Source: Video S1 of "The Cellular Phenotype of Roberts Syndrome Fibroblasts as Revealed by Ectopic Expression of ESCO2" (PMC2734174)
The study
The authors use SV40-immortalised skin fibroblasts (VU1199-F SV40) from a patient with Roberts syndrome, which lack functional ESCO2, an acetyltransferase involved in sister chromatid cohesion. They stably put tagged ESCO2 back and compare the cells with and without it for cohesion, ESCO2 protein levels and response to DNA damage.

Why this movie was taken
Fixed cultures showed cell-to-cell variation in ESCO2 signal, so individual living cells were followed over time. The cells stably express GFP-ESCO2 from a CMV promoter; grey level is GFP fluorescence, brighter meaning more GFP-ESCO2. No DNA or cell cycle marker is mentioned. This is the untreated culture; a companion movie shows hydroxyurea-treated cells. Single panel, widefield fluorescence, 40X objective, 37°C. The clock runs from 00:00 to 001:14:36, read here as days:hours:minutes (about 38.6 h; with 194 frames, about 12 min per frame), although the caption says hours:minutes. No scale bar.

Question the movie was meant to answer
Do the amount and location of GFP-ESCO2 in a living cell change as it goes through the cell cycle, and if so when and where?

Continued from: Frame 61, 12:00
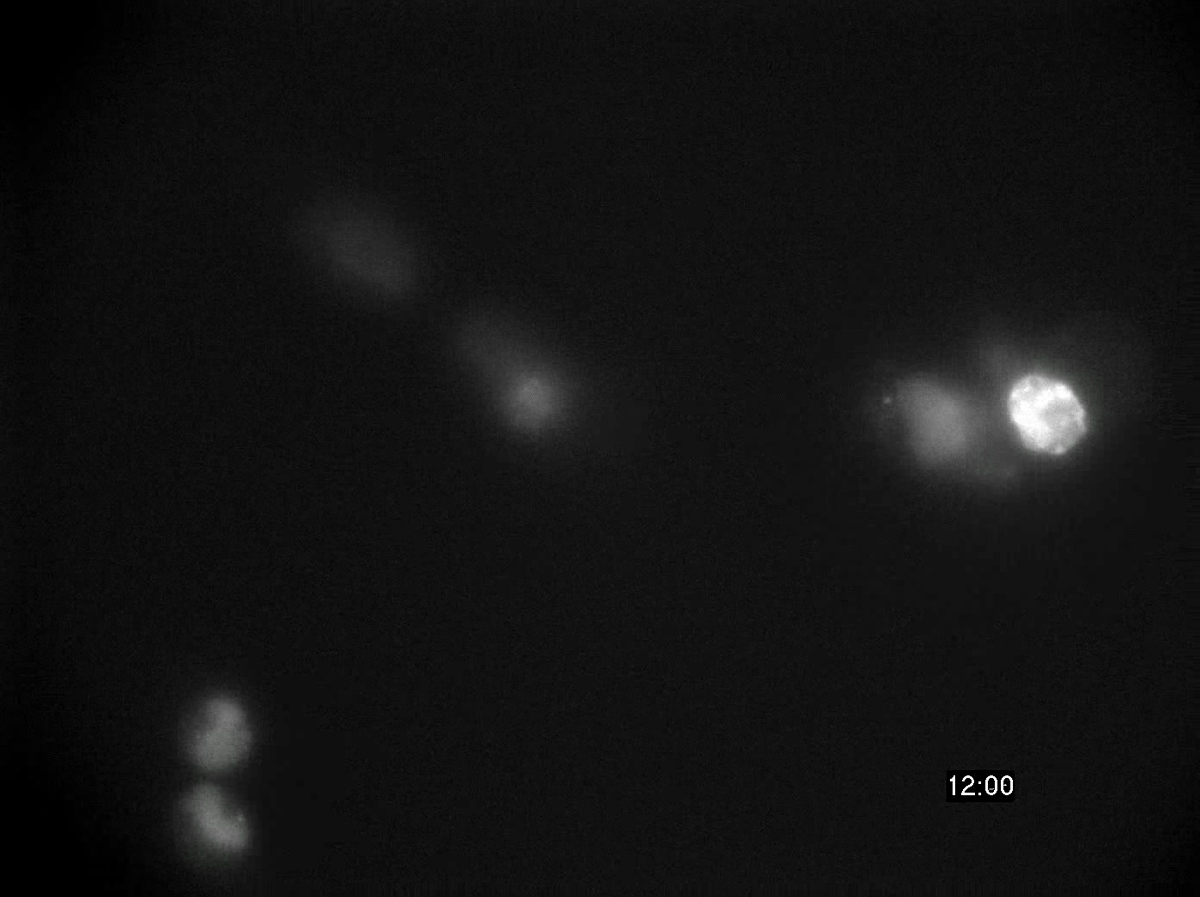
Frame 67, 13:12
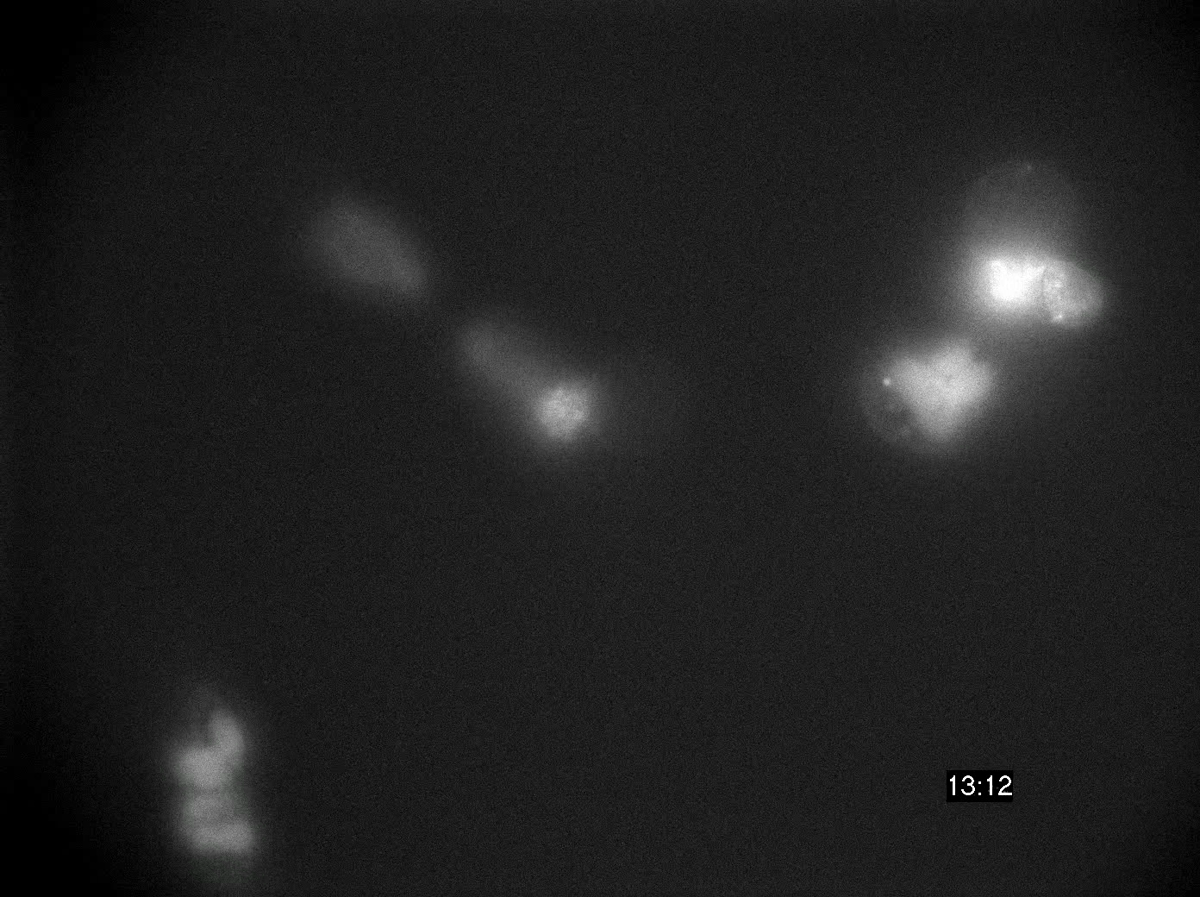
The newly divided pair keeps losing GFP-ESCO2 overall while holding what remains in its re-formed nuclei. About two hours after division the two daughters together carry roughly 45% of their mother's signal, so clearance at mitotic exit is substantial but incomplete. The return of brightness by 13:12 is shared by other cells and the background and reflects display rescaling, not resynthesis. The protein outlines increasingly distinct curved, lobed nuclei, probably because early G1 nuclei have not yet rounded out.

The intense nucleus holds its rim and coarse network until 12:48, with no envelope breakdown. At 13:00 it blurs beside a weaker oval body, and at 13:12 a granular, sharp-edged body lies on another side, under a dim rounded dome of cytoplasm. Such quick rearrangement could be blebbing in a stressed cell, or an overlapping cell rolling into focus. The unequal bodies do not look like daughters.

Its irregular neighbour keeps GFP-ESCO2 mainly nuclear, and its small dots persist without visible fragmentation. The first daughters remain comparatively weak.

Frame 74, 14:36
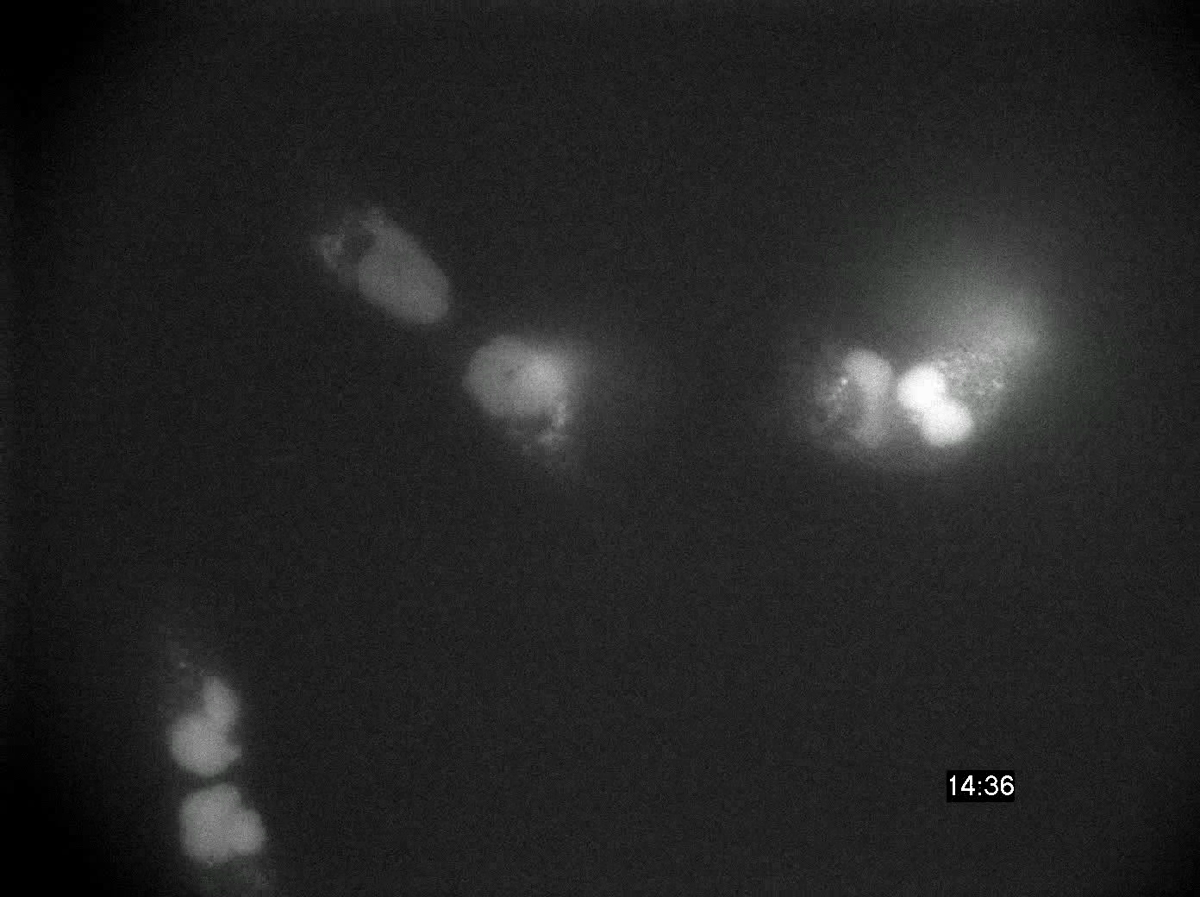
The two cells beside the intense nucleus now show nuclear GFP-ESCO2 with little in the cytoplasm. By 14:00 the irregular mass has resolved into two bent nuclei lying back to back, the brighter one crescent-shaped and then bilobed by 14:36, each with granular cytoplasm on its outer side. No evenly filled rounded stage precedes this, so overlapping cells moving apart, perhaps the suspected sisters, fits better than a new division. The intense mass becomes angular, then blurs into haze; its fate is unclear, and its fading cannot be read as degradation.

A general gain in sharpness at 14:36 reveals smooth nuclei with GFP-ESCO2 in the first daughters, about 11 hours after division. They are truly weak, not just blurred: the one free of overlying glow is now in focus, yet its nucleus holds only about a fifth of the concentration in its mother's. The younger pair moves apart and keeps lobed, filled nuclei more than three hours after division, with roughly 40% of the mother's protein between them. GFP-ESCO2 is therefore low but not absent in early G1.

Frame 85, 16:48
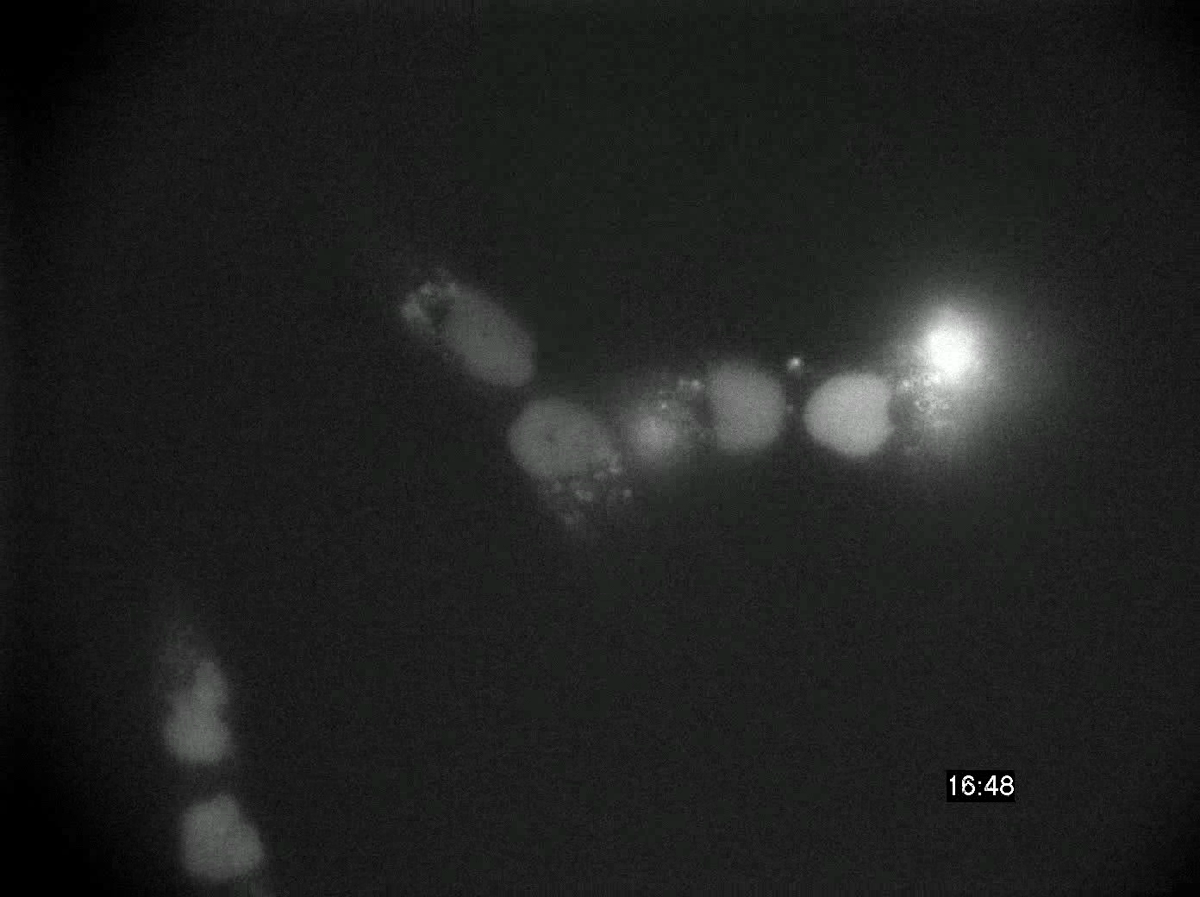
The suspected sister cells are probably rounding out their post-mitotic nuclei while keeping GFP-ESCO2 inside them, more than ten hours after their probable division. The brighter, bilobed nucleus becomes one compact body by 15:24, and its bent neighbour fills out more slowly, until by 16:48 both are nearly round and separated. Turning of the nuclei could contribute. Granules remain in the cytoplasm on their outer sides, and could be protein aggregates or autofluorescent vesicles. These orderly nuclei further weaken my dying-cell reading.

The first daughters migrate toward this pair and hold the protein evenly through smooth nuclei about 13 hours after division; small dark spots in one may be nucleoli. The glow over that daughter at 14:36 was at least partly an overlying, defocused body, since it shifts away by 16:24. The youngest pair retains filled nuclei, but both lose about a quarter of their nuclear signal even after rescaling is allowed for, so the decline that began at division probably continues into early G1.

The common dimming of cells and background as an intense, rounded cell appears from the haze at 15:36 is mostly rescaling. No cell divides.

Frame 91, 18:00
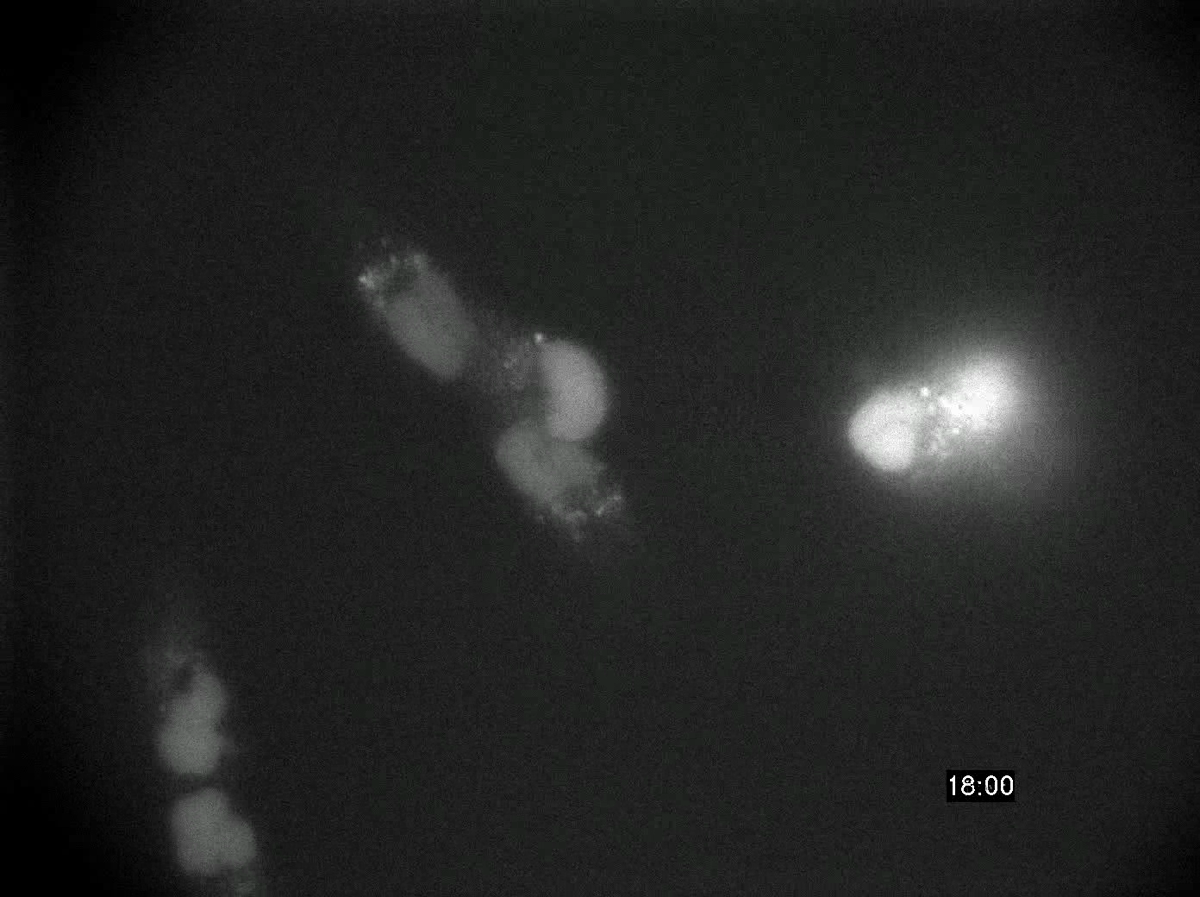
The suspected sisters separate as one cell migrates toward the first daughters, about 12 hours after their probable division, and both keep GFP-ESCO2 in the nucleus. The migrating cell's granular cytoplasm stays ahead of its nucleus, which follows faster after 17:12 and by 18:00 is a curved body pressed against or overlapping a first daughter. Contact or tension from the cytoskeleton may be bending it. This nucleus brightens more than the first daughters, but narrowing and thickening could account for that without new protein.

The other sister's nucleus becomes smaller and unevenly indented by 18:00. Early rounding for mitosis is possible, but the protein has not spread into the cytoplasm, and glow from the adjacent intense cell obscures comparison. That cell looks knobby at 17:00 before becoming hazier, perhaps through blebbing or focus changes.

A blurred body that shifts across the migrating cell and vanishes after 17:12 is probably loosely attached. The youngest pair keeps lobed, filled nuclei about seven hours after division.

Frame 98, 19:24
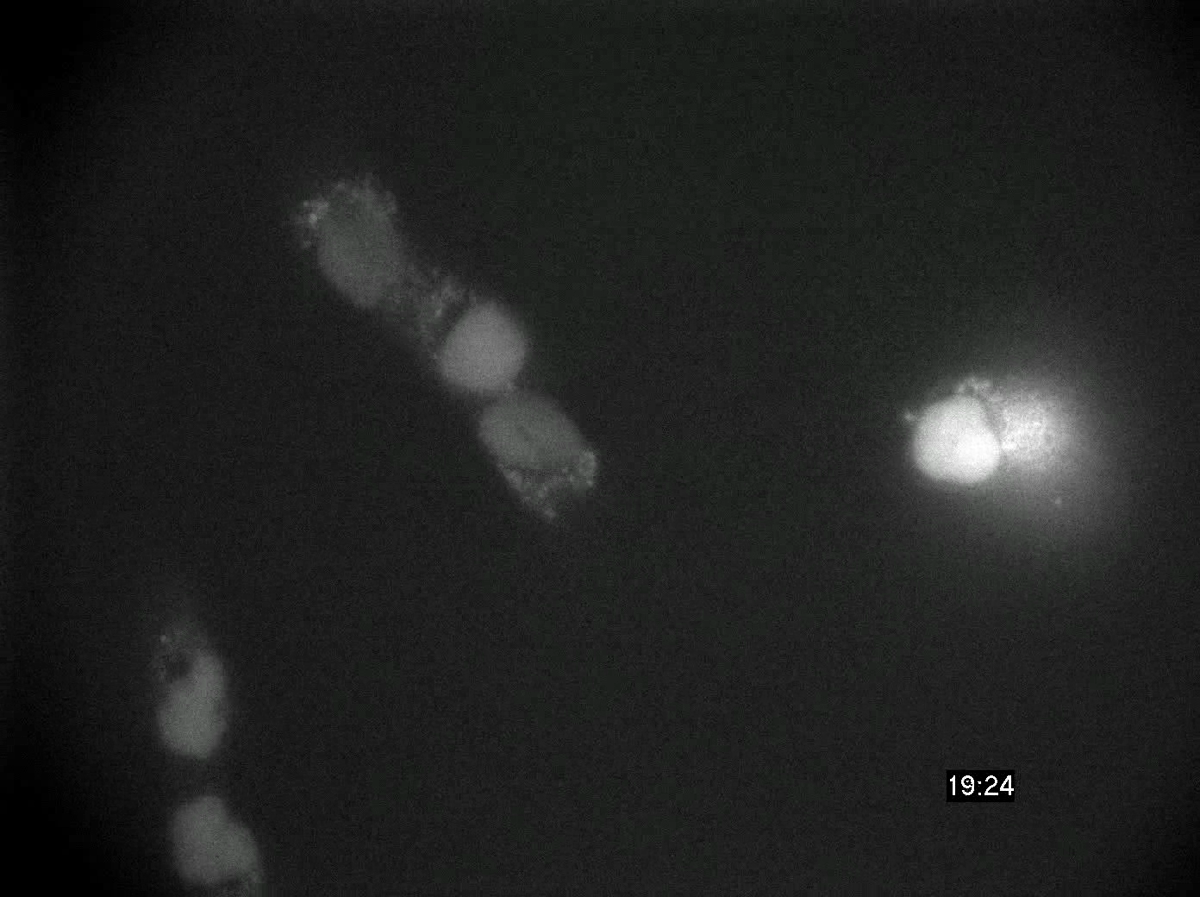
The suspected sister beside the intense cell stays in interphase: its indented nucleus fills out into a smooth, nearly round body by 18:48, with GFP-ESCO2 still sharply confined there at 19:24. My suggestion that it was starting to round up for mitosis now looks unlikely, and the indentation was probably temporary deformation. The haze beside it turns more granular, but overlap hides whether this is its own cytoplasm or the intense cell shifting focus.

The other sister's nucleus springs back from a curved shape to an oval, then a near-circle, as it moves clear of the first daughter from about 18:24. This reversible bending fits mechanical load. Its contrast with the first daughters lessens as it widens, supporting thickness over new protein.

The first daughters, nearly 16 hours after division, keep even, dimmer nuclear GFP-ESCO2. One of them migrates away in line with the sister, its granular cytoplasm leading. In the youngest pair, about eight hours after division, one nucleus is smoothing into an elongated body with a shallower notch while its sister stays clearly lobed; their protein level is steady.

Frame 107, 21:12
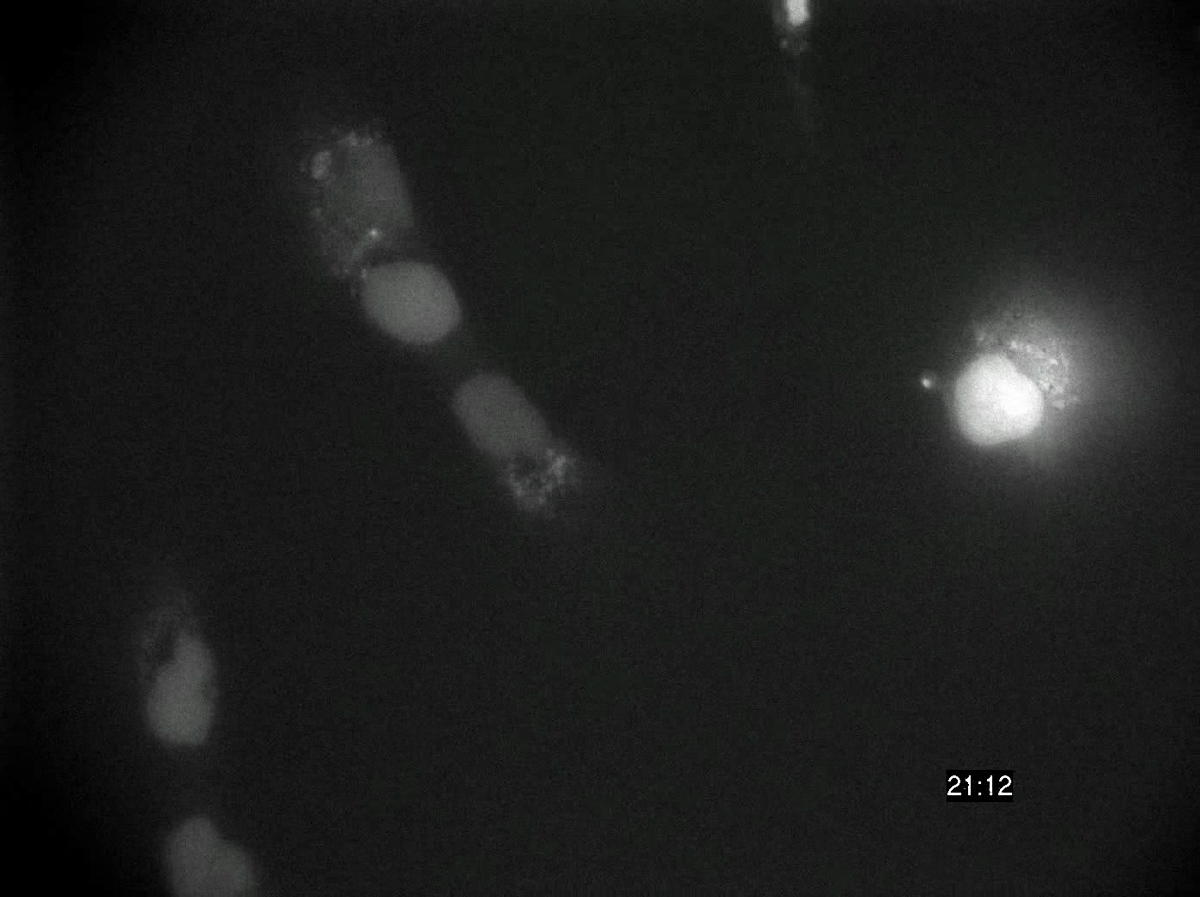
All the tracked cells remain in interphase, and the brightest nucleus begins to gain GFP-ESCO2, about 15 hours after its probable division. Allowing for display scale, its nuclear signal rises by nearly a fifth between 19:24 and 21:12, most of it after 20:00, even though the haze beside it shrinks. Entry into S phase is plausible, since G1 destruction would then end, but the rise is still small. Its migrating partner and the first daughters stay level, and no cell gains foci; the leading first daughter looks fainter only through rescaling.

The sister beside the intense cell stays far brighter than its migrating partner. Cells of the same age should match more closely, so the two either differ in protein level or are not sisters, although glow from the intense cell adds some of the contrast. A granular band hugs this nucleus and sharpens as the haze shrinks, so it is probably this cell's own cytoplasm. A faint pointed extension at 20:24 is gone by 20:48, perhaps a brief protrusion of either cell.

The migrating sister pulls clear of the trailing first daughter, its nucleus again a smooth oval.

A new cell arrives, its thin process visible from 20:24 and bright GFP-ESCO2 by 21:12; its cycle stage is unknown.

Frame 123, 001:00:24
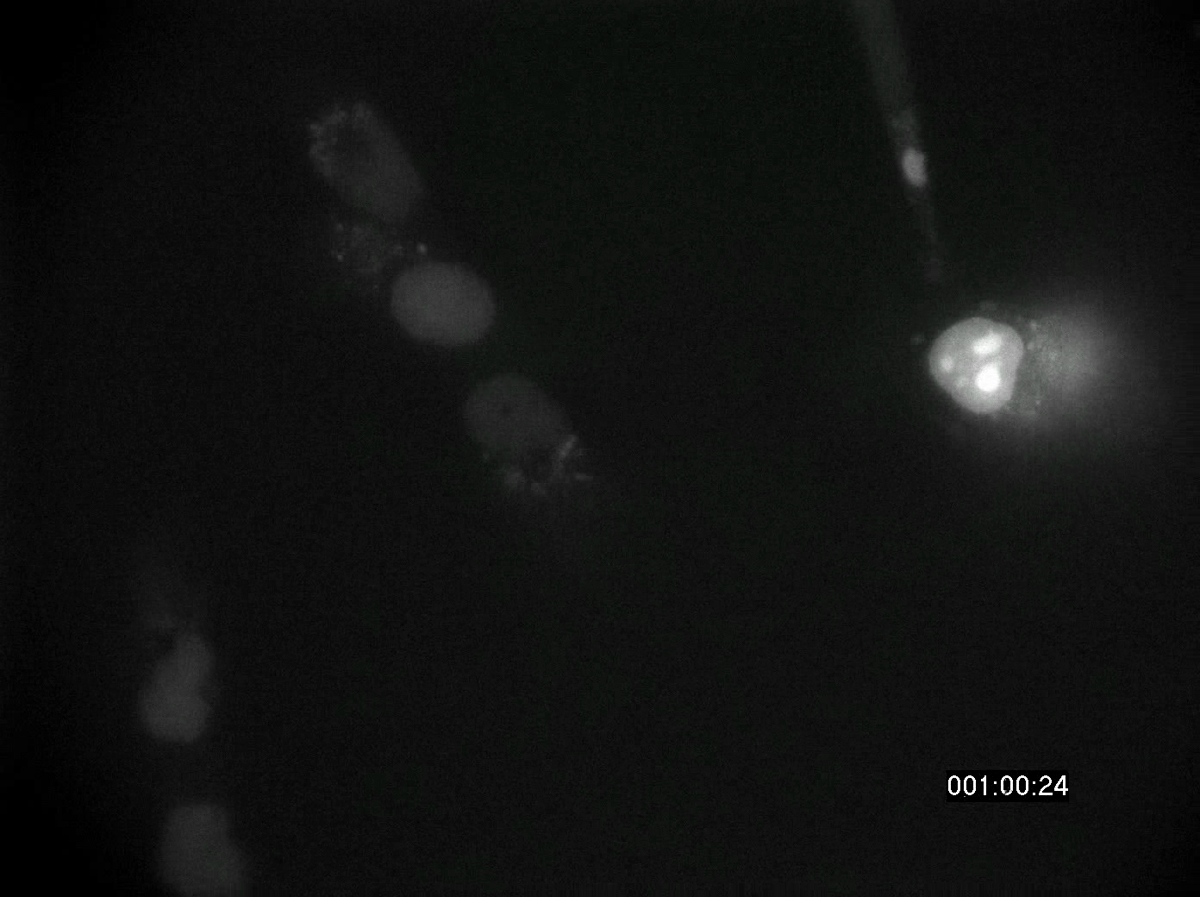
The brightest tracked nucleus, about 18 hours after its probable division, accumulates GFP-ESCO2 and gathers it into a few large patches. Allowing for display scale, its signal outside the foci rises by about half from 21:12 to 00:24. The protein is fairly even at 21:12, forms distinct patches by 22:48, and by 00:24 stands out in two bright foci and weaker ones, with no spread into the cytoplasm. Accumulation beginning before the patches fits entry into S phase, when ESCO2 is stable and works on new sister chromatids. The cells that divided most clearly also had patched nuclei beforehand. The foci may be nucleoli, where GFP-ESCO2 collects in HeLa cells, partly perhaps through overexpression or the GFP tag (PMC9884251); heterochromatin or protein condensates remain possible. Every other cell appears to dim as the foci intensify, but against the background their levels are steady, so this is rescaling.

The migrating partner and first daughters show no rise or patches; if the pair are sisters, they are out of step. The newcomer advances as a narrow spindle around a small bright body, perhaps a compressed nucleus, its leading process nearly reaching the patched cell.

